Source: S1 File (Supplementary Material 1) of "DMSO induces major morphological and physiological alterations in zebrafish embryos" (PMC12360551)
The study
The authors keep dechorionated wild-type zebrafish embryos in E3 solution containing different concentrations of the solvent DMSO, starting at 24 hours post fertilization (hpf) according to the methods, and examine the form and function of the whole embryo and several organs.

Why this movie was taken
It records the heart region of live embryos so that heartbeat can be compared between treatments. Five panels sit side by side, labelled from left to right Control (E3 without DMSO), DMSO 1%, DMSO 2%, DMSO 3% and DMSO 4%. Imaging is transmitted light on an inverted microscope, in greyscale, with no fluorescent marker. The heart is the organ of interest; no structures are labelled in the frames. Embryo age is uncertain: the caption says 48 hpf, the methods say 72 hpf. The printed clock runs from 0.07 to 9.89 s over 246 frames, some of them repeats. Scale bar 100 µm.

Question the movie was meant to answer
How does the heartbeat compare between the untreated embryo and embryos in each DMSO concentration?

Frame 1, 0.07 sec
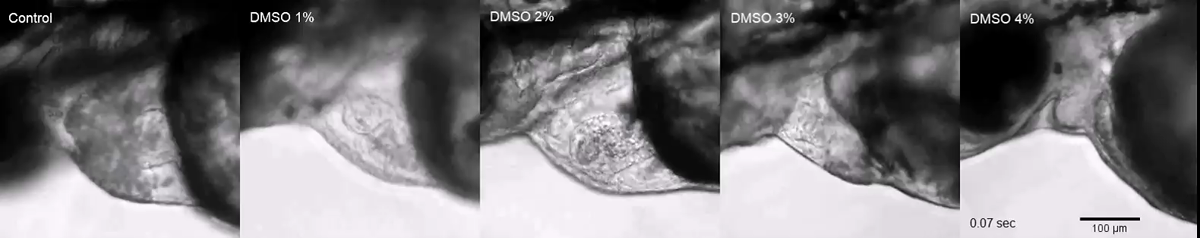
The embryonic zebrafish heart sits in the fluid-filled pericardial cavity, in the wedge between the head and the large dark yolk. At 2 to 3 days post fertilization it normally has a thin-walled atrium, which receives venous blood, and a thicker ventricle, joined by a narrow atrioventricular canal. Pacemaker cells at the inflow start an electrical wave that releases calcium in each cardiomyocyte, so the atrium contracts before the ventricle, typically two to three times per second. Embryos this small get oxygen by diffusion and can survive with a weak heart, so these recordings can test how DMSO affects rate, rhythm and force, along with heart development.

One frame cannot show beating, and each heart may be at a different phase of its cycle. In the control, a broad, mottled mass, probably a blood-filled chamber, occupies most of the cavity. The 1% embryo has fainter, rounded chamber outlines, and the 2% embryo holds a compact cluster of granules, probably blood cells inside a chamber. At 3% the cavity is smaller and its chambers hard to separate. At 4% only a narrow, clear gap with thin strands lies between eye and yolk, suggesting a poorly formed, stretched or poorly filled heart, although focus and orientation could contribute.

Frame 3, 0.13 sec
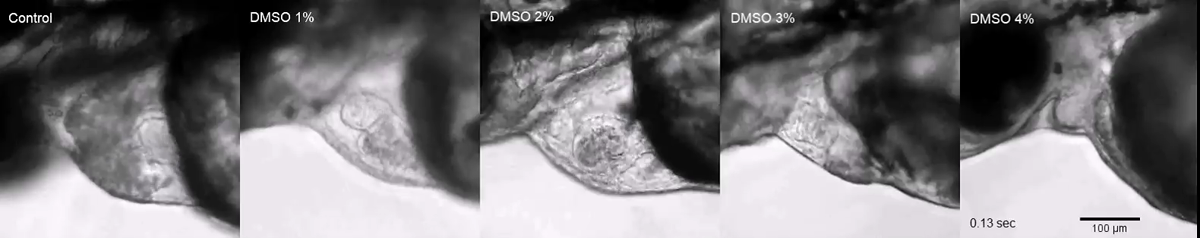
Heart muscle is contracting and relaxing in at least the control, 1% and 2% embryos: in about 60 ms their chambers change shape while the surrounding tissue stays still. The 1% heart shows it best. Its chamber nearer the head becomes a clear, round, sharply outlined sac, while its neighbour toward the yolk and ventral wall enlarges and darkens with granular content. This fits blood passing from one chamber to the other as the first contracts, although which is the atrium cannot yet be told.

In the control, the chamber wall beside the yolk redraws as a smooth, clear dome, probably in a different phase of the cycle. The mottled mass keeps its outer edge, so my reading of it as a single blood-filled chamber is uncertain. In the 2% heart the blood-cell cluster becomes rounder and more compact, as if squeezed.

The 3% heart shifts only slightly, and the 4% region does not visibly move; one short interval could simply catch a pause between beats.

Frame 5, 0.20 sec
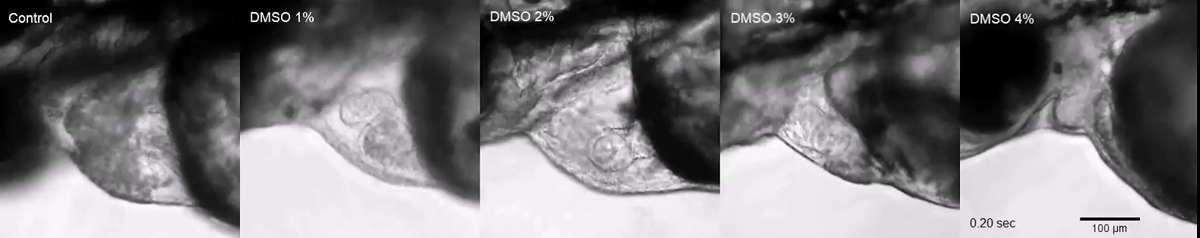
The 2% heart is in the ejection phase of a beat: one chamber drives out most of its blood cells in about 70 ms. The packed granular cluster thins to a small remnant and then an almost clear ring, while the region toward the head becomes mottled with rounded, cell-like shapes. This supports the earlier reading of squeezing and suggests the blood enters a neighbouring chamber. The contracted chamber shows two concentric outlines, probably the outer muscle and inner endocardium with cardiac jelly between them. Flow toward the head would fit atrium into ventricle, but the chambers remain unconfirmed.

In the 1% heart, the head-side chamber widens again, consistent with relaxation and refilling, while its neighbour stays full of blood. The control's clear dome fades into the mottled mass as its cycle continues.

The 3% heart now clearly moves too: a rounded, greyish chamber outline bulges within its small cavity, probably filling. The 4% heart region remains still, so a pause is still possible.

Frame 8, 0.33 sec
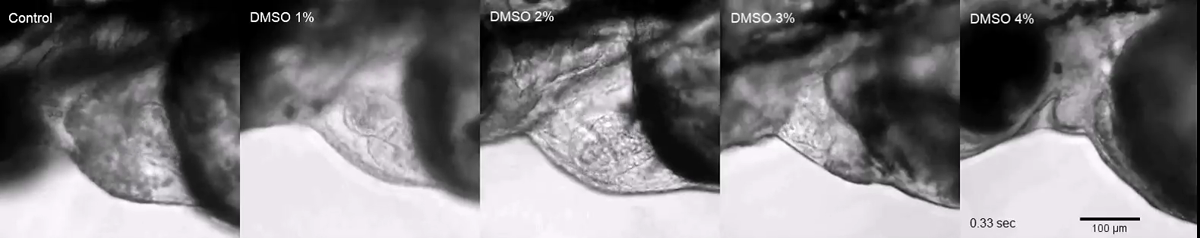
The 1% heart shows a complete hand-over of blood between chambers. Within about 70 ms, the dark, blood-filled chamber nearer the ventral wall shrinks to a small, clear sac as the head-side chamber swells with blood cells; the latter stays full at 0.33 s while the ventral one begins to widen again. Direct transfer would make the ventral chamber the atrium and the head-side one the ventricle. However, ejection by a ventral ventricle while the atrium refills from the veins would look similar, so this remains provisional.

The 2% heart is in diastole: its almost empty ring expands and repacks with granular blood cells over about 130 ms, so the muscle relaxes and blood returns promptly. The 3% heart loses its rounded bulge, probably by contracting. In the control, a thin dome-shaped wall reappears beside the yolk.

The 4% heart region is still motionless after 0.26 s, though this is shorter than a typical beat cycle and cannot establish arrest.

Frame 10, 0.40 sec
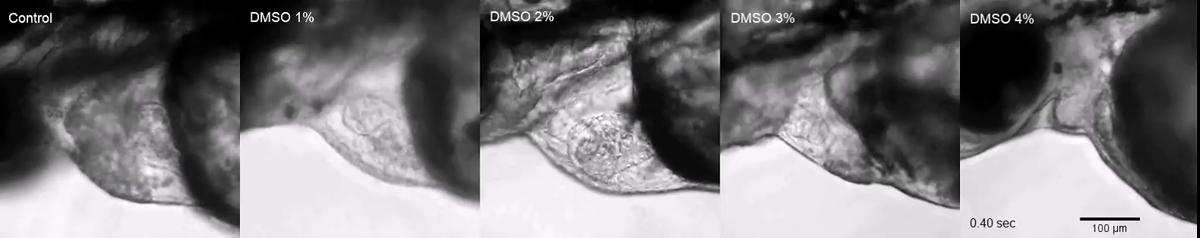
The 1% and 2% hearts are refilling for the next beat. In the 1% heart, the ventral chamber fills with dark blood cells until its thin wall is hard to see, while the head-side chamber stays full at first, then pales and narrows slightly. Because the ventral chamber starts filling before the other visibly empties, its blood probably comes from the veins, which strengthens its reading as the atrium, with the head-side ventricle beginning to eject.

The 2% chamber is broad and full of blood cells, but not yet the compact, dark sac it was just before ejection at 0.13 s. Its cycle is therefore longer than the 0.27 s that has passed since then.

The 3% heart stays drawn back from the yolk after its bulge, with a smaller, clearly outlined chamber, so it is probably near full contraction or just starting to relax. The control changes only subtly near its dome.

The 4% heart region has now stayed still for 0.33 s, close to one beat of its neighbours. That still allows a long pause between slow beats as well as an arrested or hidden heart.

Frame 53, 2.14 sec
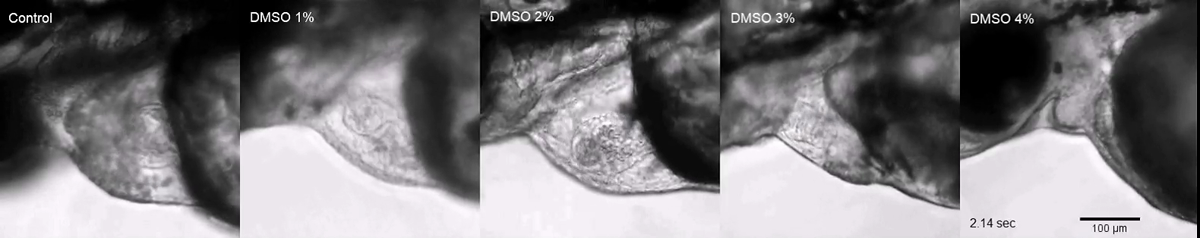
The 4% heart is beating after all, very slowly and weakly. A slim, elongated sac pressed against the yolk, probably a thin, stretched heart, twitches once at about 0.57–0.67 s, lies still for well over a second, and twitches again from 2.07 to 2.14 s. Each twitch lasts a few tenths of a second and shifts the sac's edge and the body wall below it by only a few micrometres. A pacemaker and contractile muscle are therefore probably still working, at about one beat every 1.5 s.

The 1% heart keeps a regular two-chamber beat of about 2.9 per second, and one well-resolved cycle strengthens the chamber reading. The head-side ventricle is small and clear at 1.87 s while the ventral atrium is dark with blood. By 1.97 s the atrium has emptied to a thin-walled sac and the ventricle is packed, with a notch between them, probably the atrioventricular canal. The ventricle then pales as the atrium refills by 2.14 s.

The 2% chamber empties about every 0.40 s, most recently at 1.77 s, and is packed from 1.97 to 2.14 s. The control's dome clears about every 0.42 s, so its heart is regular too. The 3% heart bulges toward the yolk about twice per second.

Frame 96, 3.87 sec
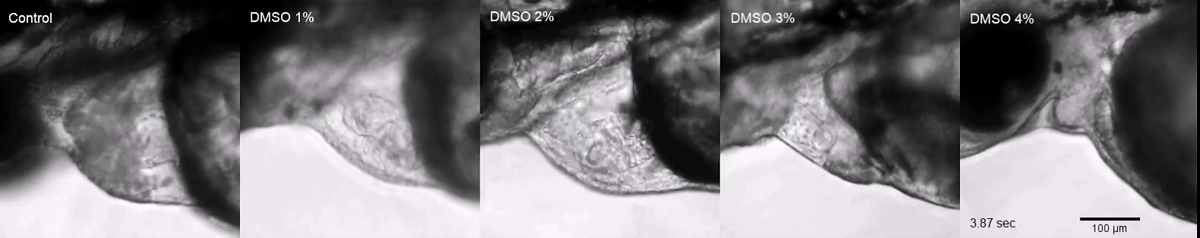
The 1% heart keeps the same order and timing it showed earlier, so its conduction and filling appear stable. Its ventral atrium holds dense blood at 3.67 s while the ventricle is small and pale, and by 3.74–3.77 s the atrium has emptied and the ventricle is packed. This transfer takes about 0.1 s or less; the ventricle then pales as the atrium refills, within a cycle still near 0.35 s. Venous return probably refills the atrium, but some backflow through an immature atrioventricular canal could look similar; in zebrafish of this age such backflow is normal before valves form (PMC2773122).

The 2% chamber is packed at 3.67–3.74 s and nearly empty by 3.77 s, so its contraction remains brisk and strong at about 2.5 beats per second. The 3% heart bulges toward the yolk at 3.74 s and draws in to a small, distinct ring by 3.87 s, so its muscle clearly shortens, though few blood cells can be seen passing through. The control's dome keeps clearing and fading inside its mottled mass.

The 4% heart twitches once more, at about 3.57–3.67 s, some 1.5 s after the previous twitch. Between the two it rests through about four beats of its 1% neighbour, so its rhythm is regular but very slow.

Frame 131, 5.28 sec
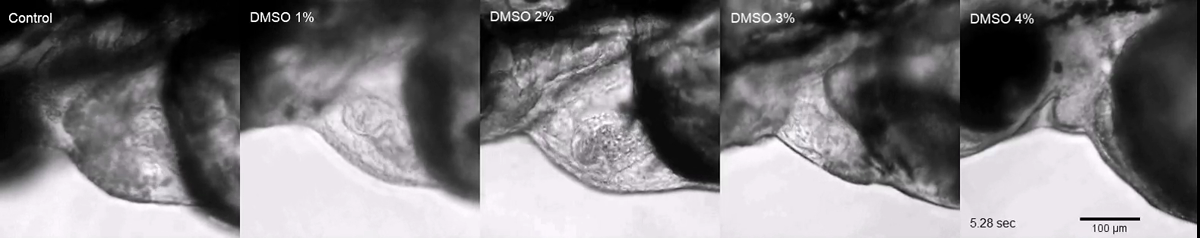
The 1% heart holds its rhythm: from ventricular ejection at about 4.9 s to the same phase at 5.28 s is again near 0.35 s. This cycle shows the timing within a beat. The ventricle is smallest at 5.01 s, with an outer and inner contour as expected of a thicker contracted wall, while the atrium is full. Over the next 0.13 s the atrium empties and the ventricle packs with blood; the ventricle then pales more gradually as the atrium refills, so filling appears faster than ejection.

The 2% chamber empties within about 60 ms, between 4.88 and 4.94 s, repacks by 5.14 s and is still full at 5.28 s, in keeping with its cycle of about 0.40 s, slightly slower than the 1% heart.

In the control, the yolk-side dome clears near 5.14 s as the mottled mass toward the head darkens. The two alternate on each beat like the chambers of the 1% heart, so the control probably also passes blood from one chamber to the other, although its outlines are too blurred to judge pumping strength. The 3% heart still bulges and draws in about twice per second.

The 4% heart twitches at about 5.08–5.14 s, shifting its edge by roughly 3 µm and settling back over a few tenths of a second.

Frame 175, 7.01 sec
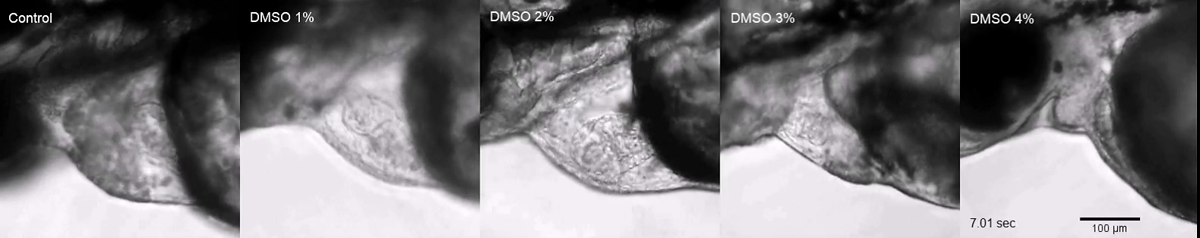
The 1% heart shows atrium and ventricle trading volume within the pericardial cavity. At 6.75 s the ventricle is small and clear, and the blood-filled atrium has expanded against its flank. By 6.88 s the atrium has shrunk to a thin sac and the packed ventricle pushes the boundary between them back. Ventricular contraction may therefore help make room for, or draw in, venous blood, though pressure would have to be measured to show suction. The same phase recurs after about 0.35 s, and 5.28 and 7.01 s match if five beats passed, or roughly 2.9 per second.

The 2% chamber is packed at 6.75 s, an almost empty ring by 6.88 s and partly refilled by 7.01 s. It was full at 5.28 s, so it has slipped in phase relative to the 1% heart, as expected from its slower rate of about 2.5 per second.

The 3% heart still bulges and draws in about twice per second, and the control's dome clears about every 0.42 s. The 4% heart twitches again at about 6.55–6.61 s, about 1.5 s after the last twitch. It beats only once for about every four beats of its 1% neighbour, so even if each twitch moved blood, its output would probably be very low.

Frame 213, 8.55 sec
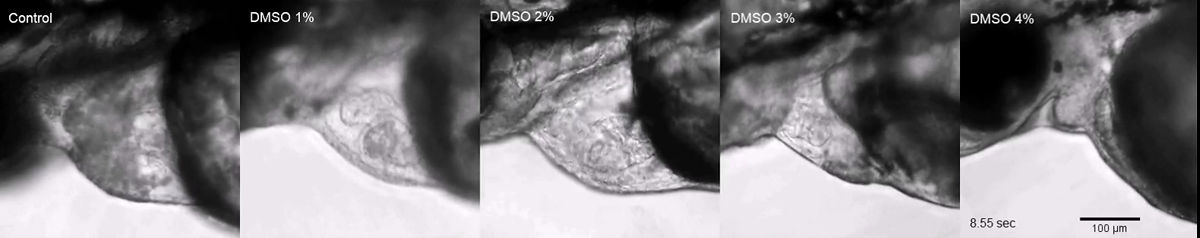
The 1% heart passes blood directly from atrium to ventricle. At 8.18 s the atrium is packed and the ventricle small and pale; at 8.25 s a continuous column of blood cells bridges the two through the atrioventricular canal. By 8.32 s the ventricle is packed and the atrium has shrunk to a clear sac. Fresh blood then appears on the atrium's yolk-facing side while a sharp fold still separates the chambers. This favours venous return across the yolk over the backflow I had considered, although a small leak remains possible. The atrium is packed again by 8.55 s, within the same cycle of about 0.35 s.

The 2% chamber is an almost empty ring at 8.15 s, partly refilled by 8.18 s, packed at 8.38–8.42 s and nearly empty again by 8.48 s. It remains regular at about 2.5 beats per second.

The 3% heart still alternates between a greyish bulge and a small ring about twice per second, with few blood cells visible. The control's dome again comes and goes. The 4% heart twitches at about 8.08–8.15 s, again some 1.5 s after the previous twitch, so its slow rhythm is holding steady rather than failing.

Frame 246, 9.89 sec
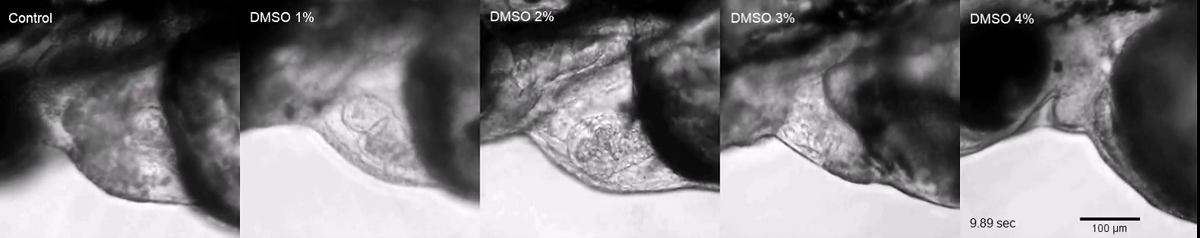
The 1% heart finishes the recording with its sequence intact. The packed atrium connects to the ventricle at 9.62 s, and by 9.69 s it has emptied while the ventricle is full. The ventricle then pales more slowly, until 9.89 s. Blood collects again at the atrium's yolk side while the fold between the chambers persists, further supporting venous filling. The cycle remains about 0.35 s.

The 2% chamber is packed by 9.55 s, squeezed into a dark, compact sac at 9.62 s, nearly empty by 9.69 s and packed again at 9.89 s. Three beats since the emptying at 8.48 s give about 0.40 s per cycle.

The 3% heart still beats, at about two per second, slower than the control's 2.4. The 4% heart gives its seventh twitch at about 9.49–9.55 s, which makes about 40 beats per minute, each moving its walls only a few micrometres. Beating is therefore moderately slowed at 3% and severely slowed and weak at 4%, but not arrested. A slow pacemaker or failure of most impulses to reach this part of the heart could set the low rate, while weak or poorly formed muscle could explain the small movement. The control's chambers remain too blurred for a fair comparison of pumping strength.

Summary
The embryonic heart pumps blood by contracting its atrium and ventricle in sequence, driven by an electrical wave from the inflow. The 1% heart shows this best: its packed atrium empties into the ventricle in about 0.1 s (8.18–8.32 s), then the ventricle pales as blood collects again on the atrium's yolk side, probably from the veins. Chamber identities are inferred from this order. The sequence persists to 9.89 s with a cycle of about 0.35 s.

The 2% heart also fills and empties strongly, every 0.40 s. The control heart beats every 0.42 s: its yolk-side dome clears as the mottled mass toward the head darkens, the same alternation as the 1% chambers, so blood probably passes between them. The 3% heart alternates between a greyish bulge and a small ring every 0.50 s, moving little visible blood. The 4% heart, probably the slim sac pressed against the yolk, gives seven brief twitches about 1.5 s apart (near 0.6, 2.1, 3.6, 5.1, 6.6, 8.1 and 9.5 s), each shifting its walls by only a few micrometres.

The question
The movie answers this for rate. The control beats about 2.4 times per second (143 per minute), 1% 2.9 (172), 2% 2.5 (152), 3% 2.0 (119) and 4% 0.67 (40). All five hearts are regular and none is arrested. Rate does not fall below the control at 1% or 2%, is moderately lower at 3% and falls steeply at 4%.

Strength is only partly answered. Blood transfer is clear at 1% (8.18–8.32 s) and 2% (9.62–9.69 s), and beating at 4% is clearly feeble. The 3% heart shortens visibly (3.74–3.87 s), but its blood cells are too faint to tell how much it pumps, and the control is too blurred to compare. With one embryo per condition, different views and uncertain age, the differences among control, 1% and 2% may be individual variation. Elsewhere, 1% DMSO caused no excess of malformations by 120 hpf, while 25–30% of embryos at 2% were malformed or dead, none of the survivors lacking a heartbeat (PMC8915880).

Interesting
First, the 4% heart beats at about a third of the 3% rate, yet with regular spacing. The pacemaker itself may be slowed, or the visible sac may follow only some impulses from a faster, hidden inflow. I am confident of the rhythm but not the cause. Calcium or voltage imaging of both chambers would separate these, and washout would test recovery.

Second, the 3% and 4% hearts lie in small pericardial cavities, whereas failing embryonic hearts often accompany pericardial swelling. Growth or heart looping may have been disturbed, or DMSO may alter water balance. I am moderately sure of the small cavities but unsure why. Measuring cavity area and staging embryos over time, with a myocardial reporter, would test this.

Third, the 3% heart moves over a smaller area and few blood cells visibly pass through it. A smaller heart, weak muscle, poor venous return or few blood cells could explain this. Confidence is low because focus and contrast differ. Labelled red cells and high-speed imaging of chamber volume and tail flow would separate these.

